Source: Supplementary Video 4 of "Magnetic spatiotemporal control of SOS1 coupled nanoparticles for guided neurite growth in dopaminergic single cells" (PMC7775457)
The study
The authors inject fluorescent magnetic nanoparticles (MNPs) into the cytoplasm of cultured cells and use a fine magnetic tip to test remote control of particles and of a signalling protein, HT-SOS1cat-Clover (HaloTag, the catalytic domain of the RAS activator SOS1, and a green fluorescent protein). Particles carrying HaloTag ligand (HTL) are designed to capture this protein.

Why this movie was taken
It belongs to the control experiment with MNPs lacking HTL. Live human SH-SY5Y neuroblastoma cells were transfected with HT-SOS1cat-Clover and microinjected with these MNPs; a micromanipulator-held magnetic tip was used during filming. Only the rhodamine (MNP) channel is shown, not Clover, in one widefield panel (60x water objective). Colours are a rainbow intensity scale, not different markers: blue low, green and yellow medium, red to dark red high (bar 0 to 1835). The printed clock runs from 1 s to 8 min 31 s, with distinct frames about 10 s apart (inferred). Scale bar 20 µm. The tip's position is not labelled in the first and last frames.

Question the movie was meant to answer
Does the distribution of MNPs without HTL inside the cells change during the magnetic manipulation, and if so where and when?

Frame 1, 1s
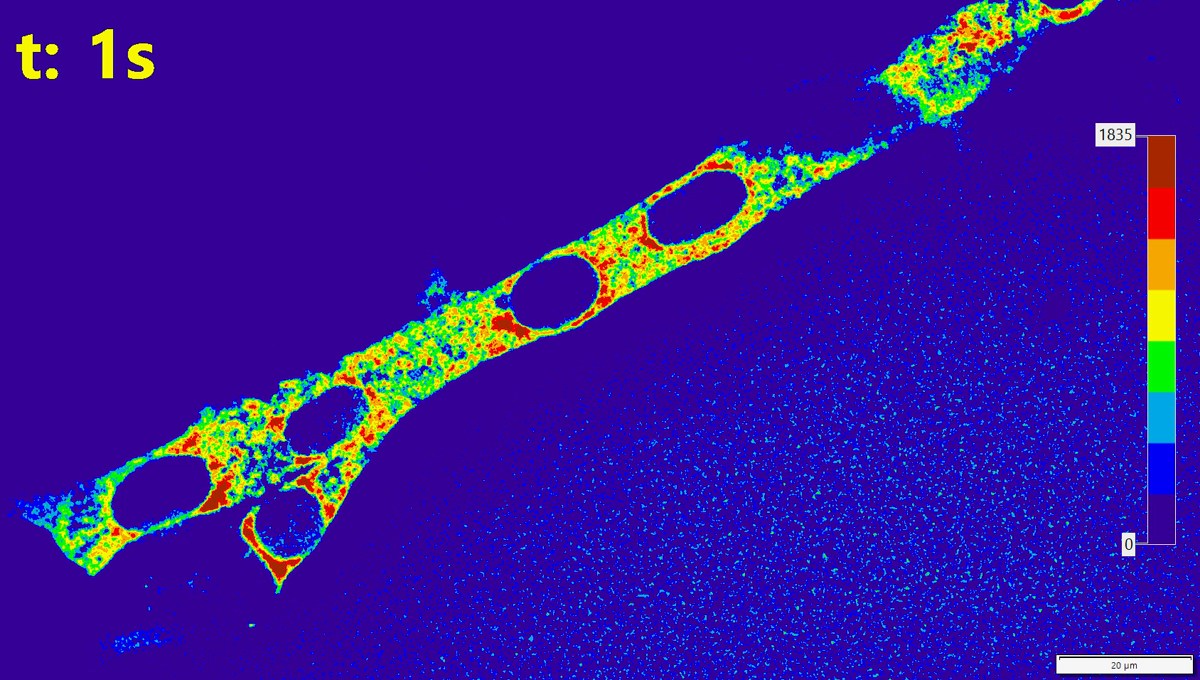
These SH-SY5Y cells carry magnetic particles loose in their cytoplasm, and the experiment asks whether a magnetic tip can redistribute them. A particle can drift through the cytosol only if it is small and inert enough to slip through the cytoskeletal mesh and between organelles; sticking or uptake into vesicles would hold it back. Magnetic pull must also outcompete diffusion, which continually evens out any gradient. These particles lack HTL, so they have no designed means of binding HT-SOS1cat-Clover through its HaloTag. The movie therefore tests particle movement itself and, without the Clover channel, cannot report on the protein.

At the start, particles occupy the cytoplasm along a chain of cells with at least five nuclei in view. The nuclei stand out as nearly empty ovals, as expected if the particles are too large to cross nuclear pores; faint speckle over two of them may be out-of-focus cytoplasm. The mottled signal probably reflects organelles excluding particles, perhaps with some clustering. Signal peaks in pockets beside several nuclei, on differing sides, and in the tapered end of the lowest cell. Widefield signal also rises with cell thickness, so these pockets need not be concentrated particles. No common direction of enrichment is evident, making this a baseline for any later shift.

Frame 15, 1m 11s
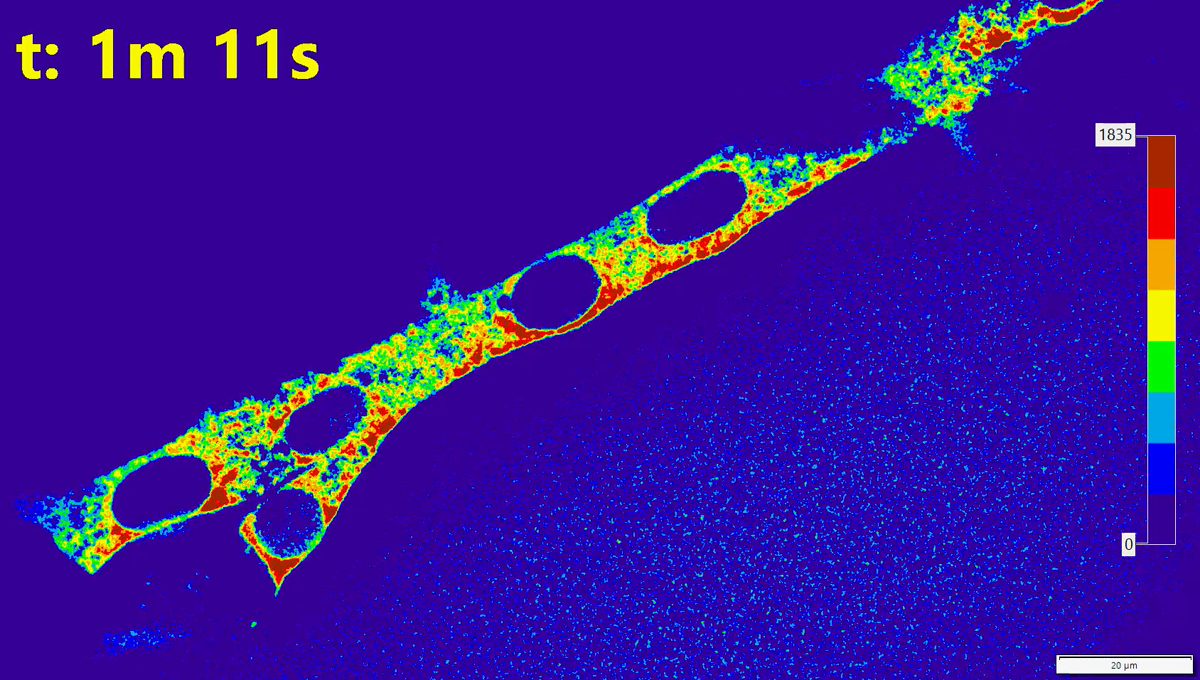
The particles are now drifting through the cytosol toward one side of the cells, most likely under magnetic pull. Up to about 31 s their pattern only shuffles locally; a faint bias appears near 41 s, and by 1 min 11 s a nearly continuous band of high signal lines the flank facing the speckled background. The opposite flank dims, most clearly beside the two middle nuclei of the chain, so particles have probably moved across the cell rather than brightened in place.

Nuclei and cell outlines hardly move, which argues against cell migration or a large change in thickness. Motor-driven transport would be unlikely to give several cells the same direction at once. The tip therefore probably lies on the enriched side, though it cannot be identified here. Particles seem to pile up against the plasma membrane, which they cannot cross, while the still-mottled interior suggests that organelles slow some of them or that transport is unfinished. Within about 30 s, many particles have proved mobile without HTL.

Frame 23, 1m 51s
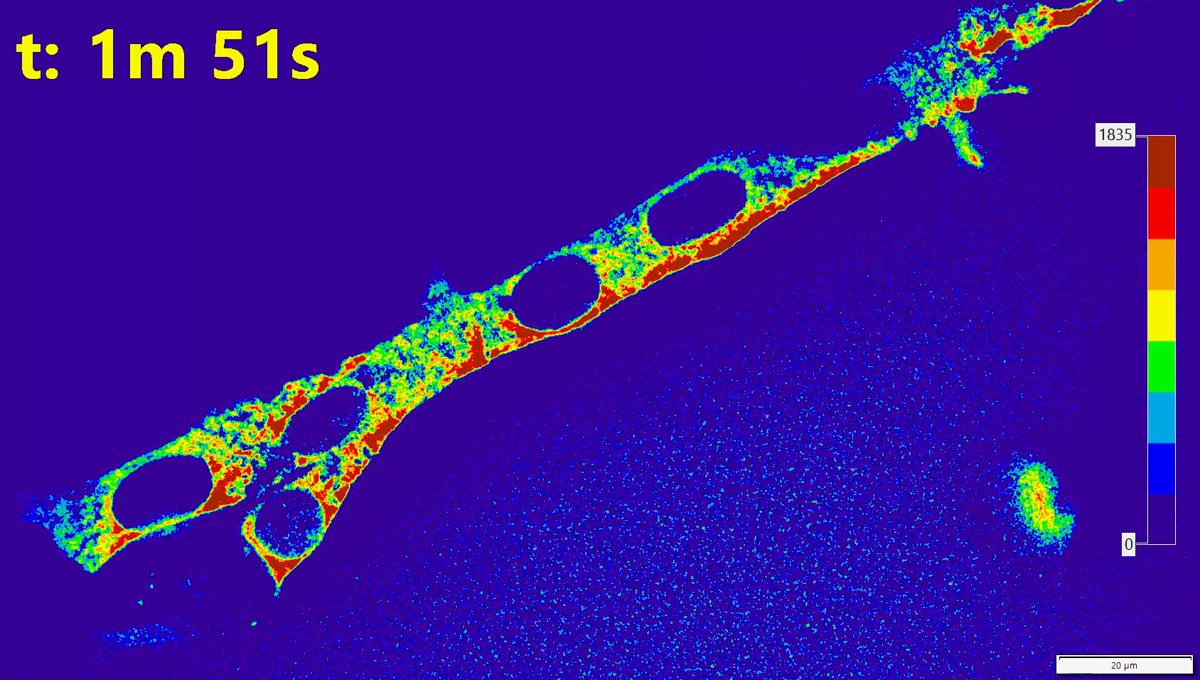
The particles keep drifting toward the same side and are packing more tightly against the membrane there, so magnetic pull still outweighs diffusion. Beside the two nuclei in the upper half of the chain, the band thickens and becomes more continuous, extending into the tapering process, while the opposite cytoplasm dims further. The response is uneven in the lower cells. Strong pockets build along the far edge of the neighbour's nucleus, but they probably belong to the lower-left end cell: the companion recording shows that this cell lacks HT-SOS1cat-Clover whereas its neighbour has it, so two separate cells meet here and the pockets may be particles gathering on the end cell's magnet-facing side.

In the uppermost cell, particles progressively enter two thin processes on the enriched side. One was already faintly outlined, and the companion recording shows the other at its full length from the start, so both are filling rather than growing.

A bright patch also appears abruptly outside the cells at 1 min 51 s as the nearby speckle recedes. It is probably the repositioned tip carrying particles, as a similar tip did in other work (PMC8471295), which would support its inferred side.

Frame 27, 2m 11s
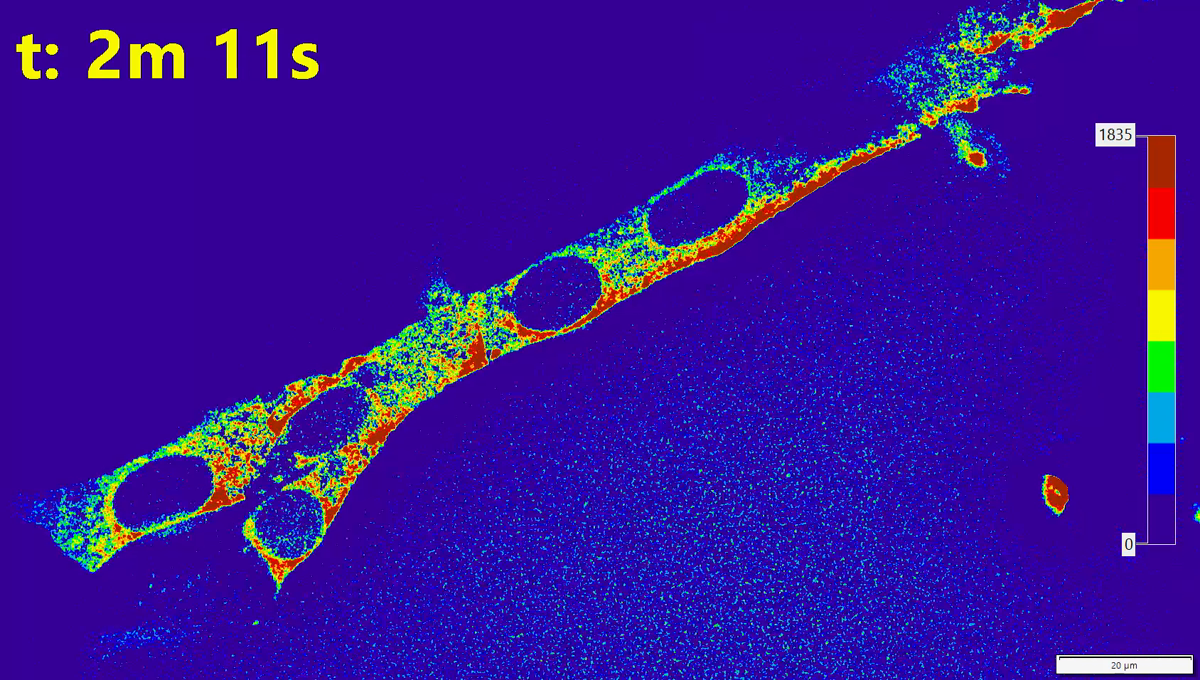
The particles are still held against the membrane on the enriched side, and the gradient looks close to a steady state, with magnetic pull roughly balanced by diffusion and crowding. The flank band beside the two upper nuclei persists with little further change. In the lower cells, the pockets along the far edge keep joining up and remain continuous with the lower-left cell, so they are more likely particles entering that cell's overlapping process than particles trapped in its neighbour. Between about 2 min 1 s and 2 min 11 s, a small dense spot also separates from the flank band below the second nucleus, which suggests that some particles there are enclosed or clumping.

The clearest continuing movement is in the uppermost cell, where particles gather at the end of one thin process, first as a small spot and then as a dense cap at 2 min 11 s, while the cell's interior dims. The process hardly lengthens, so particles are probably travelling along its cytosol until the membrane at its end stops them.

The abrupt graininess at 2 min 11 s also covers nuclei and background, so it is probably noise, not dispersal or nuclear entry. The outside patch shrinks and brightens in the same step, perhaps as the tip, or particles on it, shifts position or focus; its identity remains uncertain.

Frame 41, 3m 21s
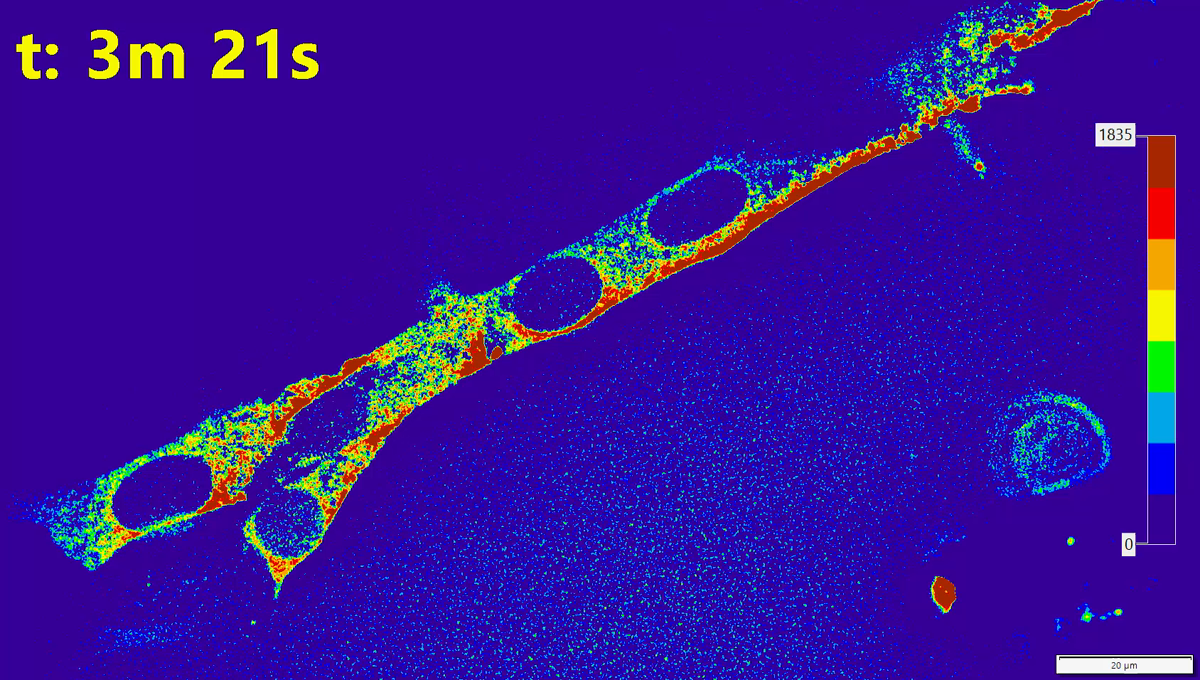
The particles remain pinned against the membrane on the enriched side, so the near balance between pull and diffusion holds; along the two upper nuclei the flank band barely changes. The outside patch makes two steps, by 2 min 31 s and between 2 min 51 s and 3 min 1 s, and small bright spots shift with it. That fits particles or debris stuck to the repositioned tip. The second step runs roughly parallel to the chain, toward the lower cells, but they show no clear new gradient.

The uppermost cell changes most. One thin process fills further, whereas the other still has its dense cap at 3 min 1 s and has lost it by 3 min 11 s, when a compact ring lies outside, about 11 µm beyond its end on the tip side. In the companion recording, a compact spot of HT-SOS1cat-Clover sits at the process end at 3 min 0 s and lies between that end and the ring's position at 3 min 10 s. The bright patch gives no such signal, so this is not simply bleed-through from particles. The crowded end therefore very probably tore or pinched off as a fragment holding both particles and cytosolic protein, and was being pulled toward the tip. By 3 min 21 s a broader, fainter ring lies near the patch, perhaps the fragment spread or out of focus on the tip; that identity remains a guess.

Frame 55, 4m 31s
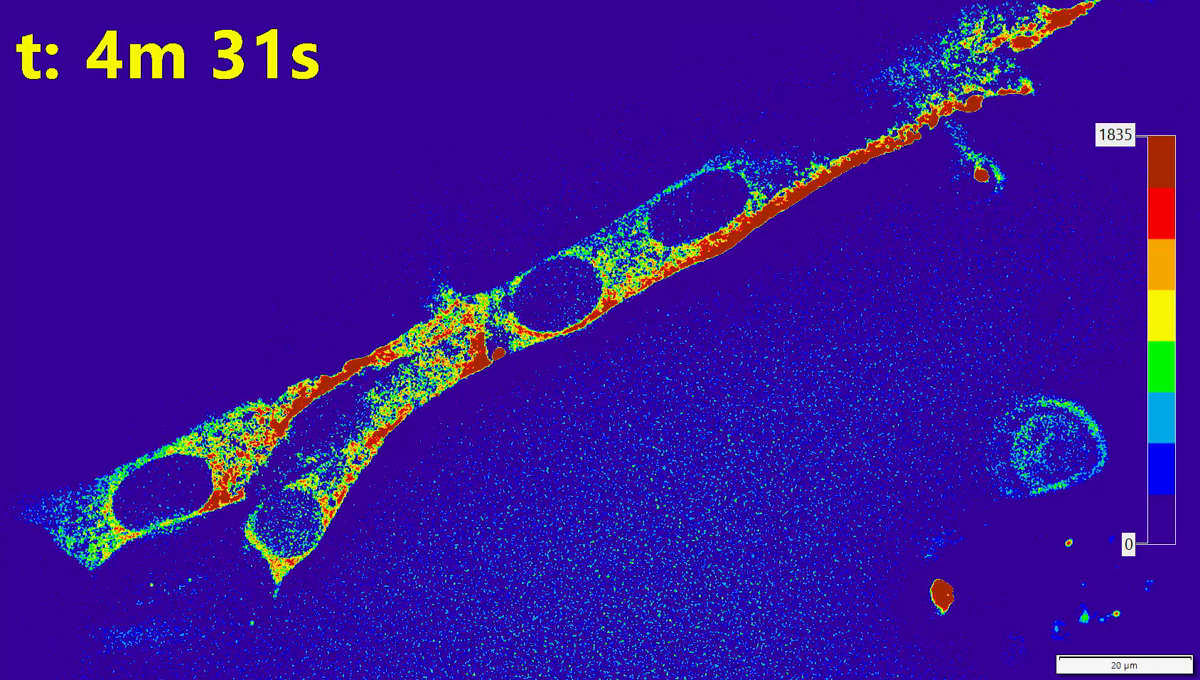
The particles are still held by a steady pull, and slower redistribution continues where cytosol remains passable. With the outside patch nearly still, the flank band beside the two upper nuclei barely changes. In the lower cells, the band along the chain's far edge gradually becomes longer and more continuous, while the neighbouring interior thins. This band is most likely the lower-left cell's process filling: that cell carries no HT-SOS1cat-Clover in the companion recording, yet the band runs unbroken from its body across a Clover-filled neighbour, so the two overlap. Below the second nucleus, the small dense spot persists and the cytoplasm around it has almost emptied of particles, although Clover still fills it, so the particles have left without the cytoplasm retracting.

In the uppermost cell, the thin process that lost its cap gradually refills at its end, ending as a rounded bead with a faint side extension. Its supply of mobile particles therefore seems intact, so the tear probably resealed. The ring outside hardly moves, as expected if it is held on the tip rather than drifting.

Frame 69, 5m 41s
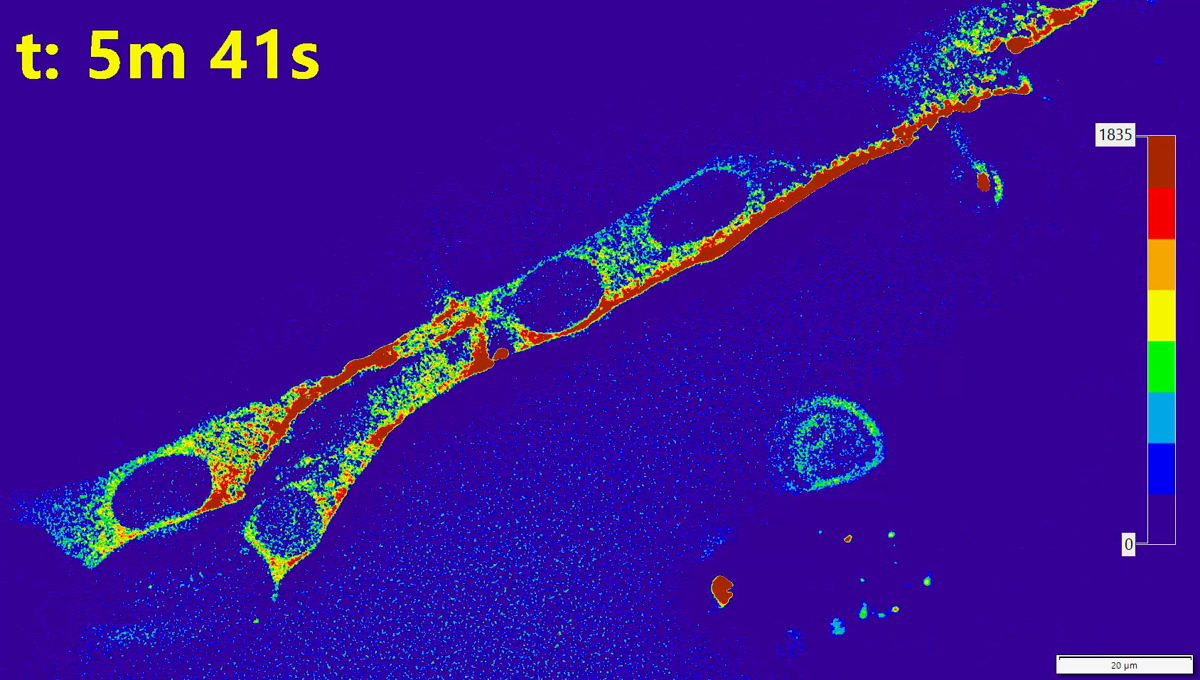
The cells hold their particles in nearly the same gradient while the pull continues, with only slow further packing where cytosol is still passable. The flank band beside the two upper nuclei barely changes, and the process of the lower-left cell, seen as a band along the lower cells' far edge, fills slightly further. In the uppermost cell, the refilled process keeps its dense end bead, and its side extension brightens a little as the stalk stays faint, so particles are probably still collecting there.

Between 5 min 31 s and 5 min 41 s, the outside patch, small spots and ring jump together by roughly 30 µm toward the lower cells, and the speckle-free zone shifts with them. This strongly supports material carried on the tip, which probably shades the background. The ring is therefore tip-borne rather than floating free, which is also what a fragment torn from the cell and captured by the tip would do. The cells show no clear response yet, which is unsurprising because the first gradient took tens of seconds to form.

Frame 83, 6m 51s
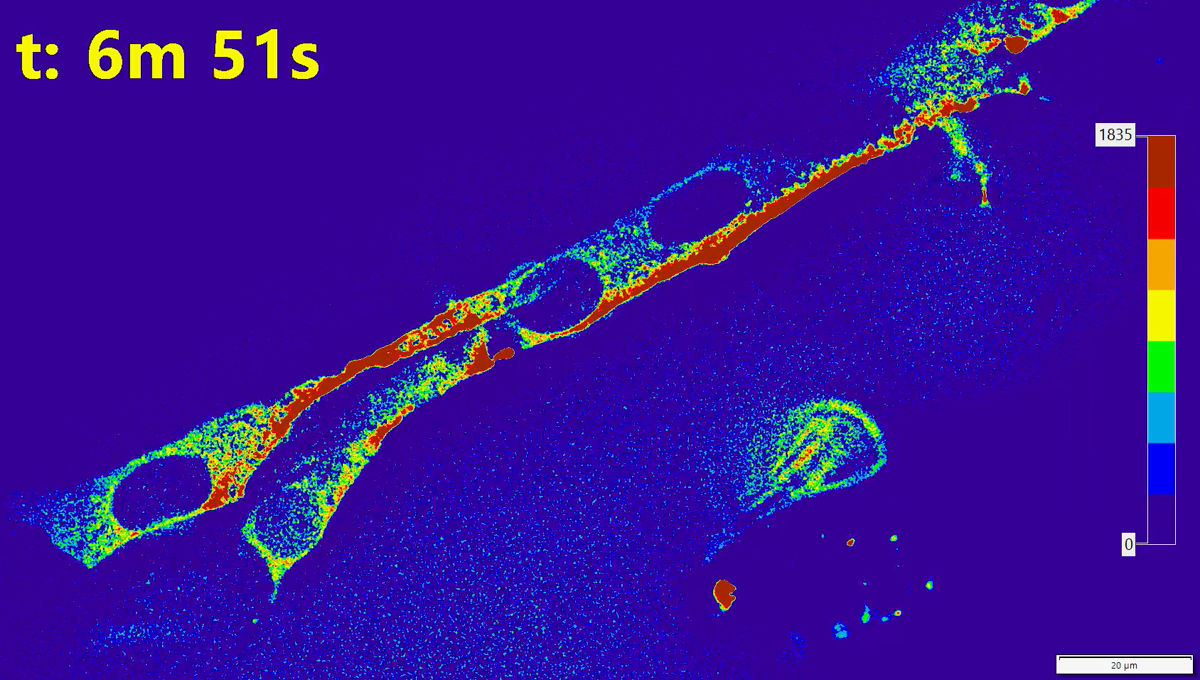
The cells are now responding to the tip's jump: the pull on the chain strengthens and, in the uppermost cell, changes direction. Beside the two upper nuclei, which now lie closer to the tip-borne patch, the flank band stays dense while the opposite cytoplasm loses roughly a quarter of its remaining signal by 6 min 31 s, so the earlier balance shifts with the tip. In the uppermost cell, the process with the end bead has straightened by 6 min 1 s and extended slightly as a fine thread toward the lower side. Its bead then shrinks, leaving a thin bright end, while its stalk fills. In the other process particles drain from the shaft, leaving it thin and broken, while its dense end and base stay bright. Tension on the trapped particles may be bending the first process.

In the lower cells, the far-edge band becomes denser and continues toward the next nucleus, where a faint streak now crosses. That supports a process of the lower-left cell overlapping its neighbours.

Between 6 min 21 s and 6 min 51 s the outside ring gains bright linear streaks while the patch stays still. Fresh particles gathering along the tip could explain this, but so could a focus change. Background speckle returns gradually near the uppermost cell, so the shaded zone has moved away with the tip.

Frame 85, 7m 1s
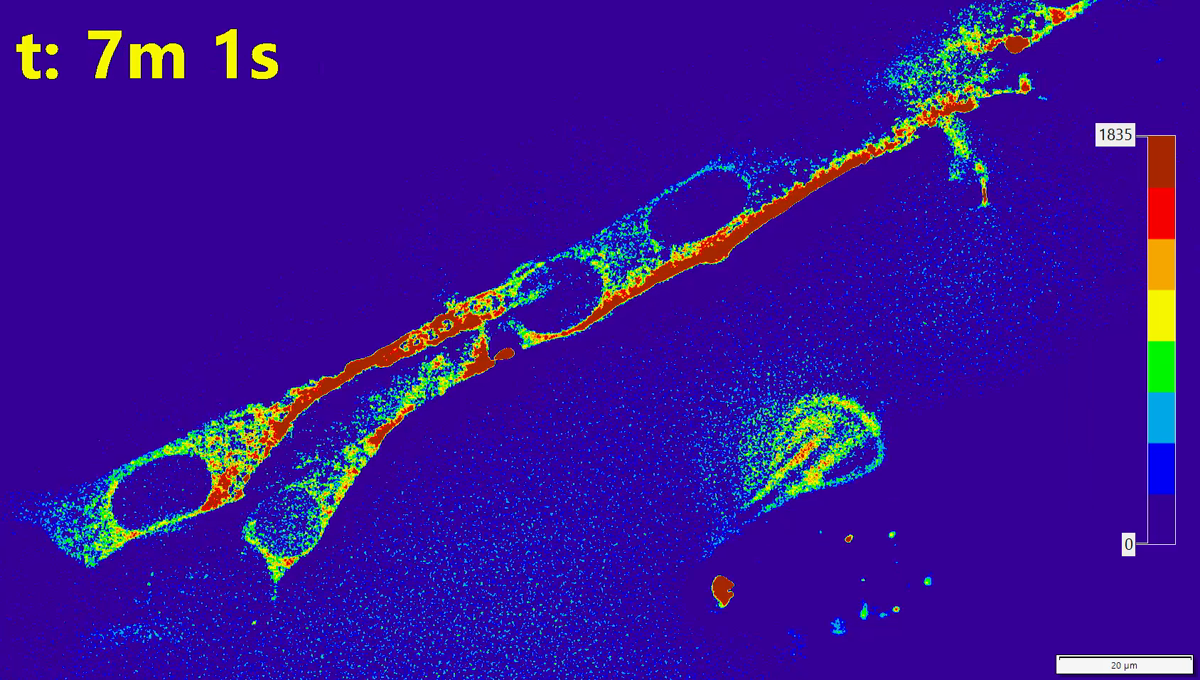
The cells keep their particles in essentially the same arrangement over these 10 s, so the redistribution that followed the tip's jump has slowed or is now too gradual to see. The flank band beside the two upper nuclei, the lower cells' far-edge band and the filling of the uppermost cell's first thin process all hold, and the nuclei still exclude particles. Pull is probably again nearly balanced by diffusion, crowding and the membrane barrier. Whether the main flank band could relax cannot be told while the pull continues.

The clearest change is outside the cells, where the ring's inner streaks brighten and broaden while part of its rim dims. The ring and the patch creep slightly together, again fitting material carried on the tip. The cells stay sharp, so a general refocus is unlikely, but a small change in tip height could explain this as well as newly captured particles.

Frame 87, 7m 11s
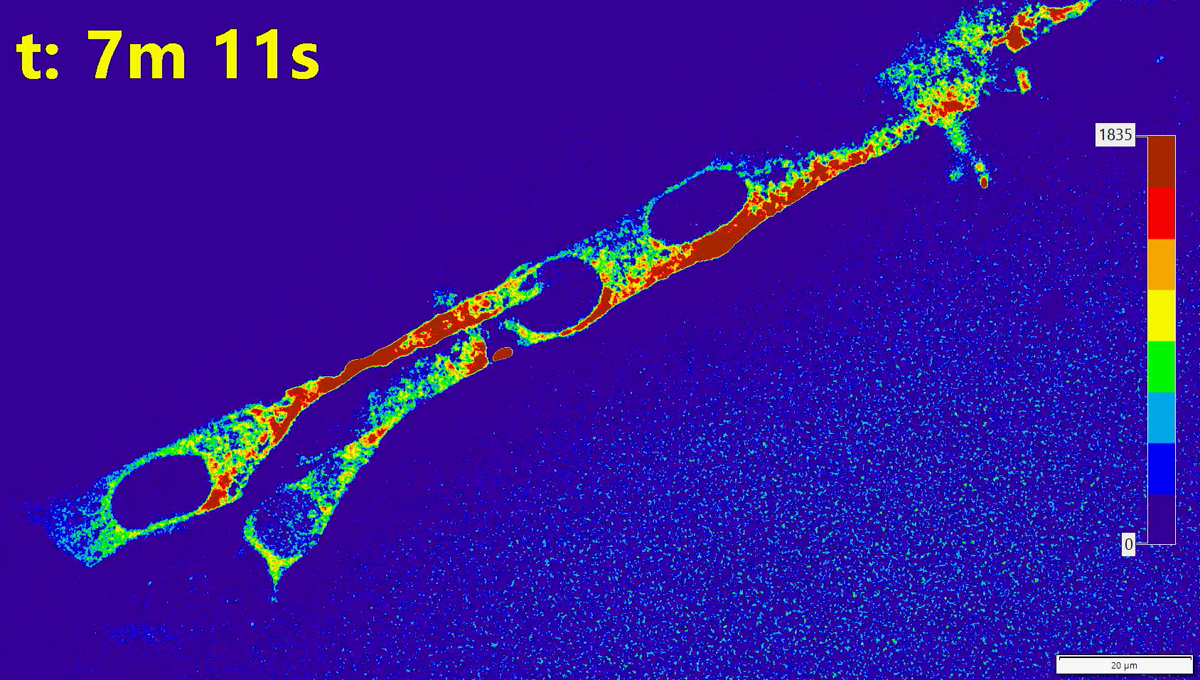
The particles are starting to spread back into the cytosol, most likely because the tip has been withdrawn and diffusion is no longer opposed. The outside patch, ring and small spots all vanish together within 10 s, and speckle fills the zone they occupied. This fits tip-borne material and shading better than free debris.

Beside the two upper nuclei, the flank band loses its sharp inner edge: signal spreads inward between and beside the nuclei, while the far side has barely gained yet and the connecting process toward the uppermost cell dims. The flank of the lower cell's process also breaks up. Much of the main band remains, as expected so soon after release, although a slight focus change could contribute.

In the uppermost cell, the thin bright end of the first process shortens by about 3 µm into a compact bead, as a stretched membrane tether would recoil once the particles inside it stop being pulled; particles moving back inside it would look similar. The other process's dense end stays almost in place while its shaft loses nearly all signal, so it is left as an isolated segment.

